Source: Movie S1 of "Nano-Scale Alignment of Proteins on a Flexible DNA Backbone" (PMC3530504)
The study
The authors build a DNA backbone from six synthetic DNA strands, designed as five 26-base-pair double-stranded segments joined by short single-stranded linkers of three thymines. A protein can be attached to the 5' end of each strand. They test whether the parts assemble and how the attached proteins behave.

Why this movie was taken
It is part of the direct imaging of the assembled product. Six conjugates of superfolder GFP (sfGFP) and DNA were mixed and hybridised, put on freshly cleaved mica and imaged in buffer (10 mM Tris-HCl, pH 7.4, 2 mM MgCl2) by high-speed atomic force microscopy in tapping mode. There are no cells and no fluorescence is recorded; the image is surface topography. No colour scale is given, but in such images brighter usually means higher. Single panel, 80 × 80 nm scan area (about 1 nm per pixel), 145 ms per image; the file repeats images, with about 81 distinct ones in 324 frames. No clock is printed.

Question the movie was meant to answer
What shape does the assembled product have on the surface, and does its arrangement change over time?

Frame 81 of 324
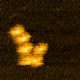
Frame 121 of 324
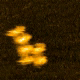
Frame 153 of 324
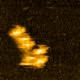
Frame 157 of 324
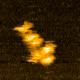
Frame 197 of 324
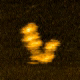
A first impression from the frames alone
The third sfGFP appears to exchange neighbours: it leaves the free end and joins the second protein. Through the folded phase (frames 101-147) the third lobe sits against the free-end lobe and apart from the second. By frame 153 it lies close to the second, with a gap toward the free end, and it stays there in frames 157 and 165. The later open U keeps this new pairing, so this local step may have preceded and permitted the opening of the whole complex. The notes describe the step and the opening separately. Weak sfGFP-sfGFP contact, a protein changing sides of its DNA node, or a new mica contact could each explain it; which one is inference.

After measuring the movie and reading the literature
One protein shifts on a flexible DNA string
In one six-protein chain on a jointed DNA backbone, one protein moved about 4 nm closer to its neighbour within about two images and mostly stayed there; the chain later opened for good, but the opening was mainly a movement of another arm and a causal link was not tested.

The local step is real in one complex; what caused it, and whether it mattered for the opening, cannot be tested with these movies.

Movie S1 shows six sfGFPs on a jointed DNA backbone lying on mica, with every image repeated four times. Fitting six lobes to all 81 images shows the third protein about 10.9 nm from the second in frames 101-145 and 6.9 nm in 149-173. Of six spacings this is the clearest lasting change relative to local scatter. The gap between lobes 2 and 3 fills and that between 3 and 6 deepens in six of seven images. Synthetic images and different starting points give the right distance within 0.2 nm.

Some measurements limit this. The move is spread over frames 145 and 149, and lobes 1 and 6 also jumped briefly in 145. Lobe 1-2 spacing, unchanged at the step, lengthens from frame 157. Other lobes move as far later. The short 2-3 distance also appeared briefly at 41-45.

"Exchanging neighbours" is right for spacing but not shown for contact. Lobes 3 and 6 were already about 12 nm apart beforehand, so their touching is probably tip broadening. The image-to-image link between the two distances is no stronger than expected because both include lobe 3.

For the opening, the order agrees with the first reader: open images are 7 of 37 before the step and 38 of 44 after, and the lasting run starts at frame 185. Yet 5 of the 7 earlier open images had lobe 3 in its far position, though all were brief. Most of the later widening is not due to lobe 3: its movement alone gives a 3-6 distance of 14.9 nm, that of lobe 6 alone 18.4 nm, and the observed value is 18.7 nm. I therefore favour a separate arm swing, but one trajectory cannot rule out that the step favoured it.

In Movie S2, 0 of 1 complex followed showed a similar step, with only three of its five gaps usable.

The design predicts mobility: if lobes run in chain order, proteins 2 and 3 are separated by a hinged duplex and each protein has a soft tether. The authors report general fluctuation and show a still, without measuring it. Mica holding, weak GFP contact and a tip push, an effect documented in PMC7496922, all remain possible. The value is modest: one measured example of expected flexibility.

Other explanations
1. The step permits or favours lasting opening (about 15%). For: 7/37 open images before, 38/44 after; lasting opening follows by 9-11 images; the other short 2-3 event (41-45) coincides with 3-6 of 17.6-17.9 nm. Against: 5 of 7 early open images lack the short distance (all brief, 1-2 images); lobe 6 supplies most of the opening; n = 1.
2. Exchange of weak sfGFP-sfGFP contacts, 6 to 2 (about 10%). For: dimer-prone variants associate on this backbone (Fig. 4, FRET). Against: 3-6 centres were already about 12 nm apart before the step, well over a GFP barrel (about 4 nm, established knowledge), so that touch is probably tip broadening; 6.9 nm is also too long for direct contact, with nominal calibration.
3. Tip push as the trigger (about 10%, overlaps the main explanation, so shares do not add exactly). For: shift lies along the slow scan axis; HS-AFM tips disturb tethered proteins (PMC7496922). Not testable here.
4. Tip change, distortion or fit artefact (about 3%). Against: 1-2 unchanged at 149-153, fitted widths 5.1-5.3 and 3.5-3.7 px across the step, controls pass. For: other lobes jumped in frame 145, and 1-2 lengthens from 157.

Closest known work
Nearest: PMC3530504 (source, opened). Same movie; reports fluctuation in general and, in solution, weak dimer-prone CFP/YFP association on the same backbone. What is left as new is only the measured trajectory of one lobe in one complex.
PMC7496922 (opened, passages): HS-AFM tip disturbs streptavidin bound on DNA origami, possibly by lateral force; differs in scoring loss, not repositioning.
PMC11475364 (opened, passages): HS-AFM of streptavidin switching on and off DNA linkers; differs in scoring binding state on rigid origami.
PMC6471090 and PMC7731963 (search openings only, not opened): GFP low-affinity dimers; APOBEC3G on DNA by HS-AFM; leads only.

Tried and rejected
1. Distance correlation as proof of exchange: rho -0.66 over the movie reflects slow steps; -0.48 (frames 1-145), 0.15 (149-321); image-to-image -0.28 equals the shared-lobe null.
2. My first claim that only lobe 3 moved between 145 and 149: withdrawn, because lobes 1 and 6 also jumped in frame 145.
3. My first claim that 1-2 stays at 9 nm: true only at 149-153.
4. My first reading that earlier openings refute a link: narrowed, because they were brief and open images rise from 7/37 to 38/44.
5. Onset at 153: the first shifted image is 149.
6. Drift: the whole-complex shift of about 6 nm comes at 157, after the step.
7. Movie S2 after 549 and its gaps 1-2, 2-3: tracking failed, not used. Its scale is 80 nm in the legend but 100 nm in Fig. 3C, so pixels are used.

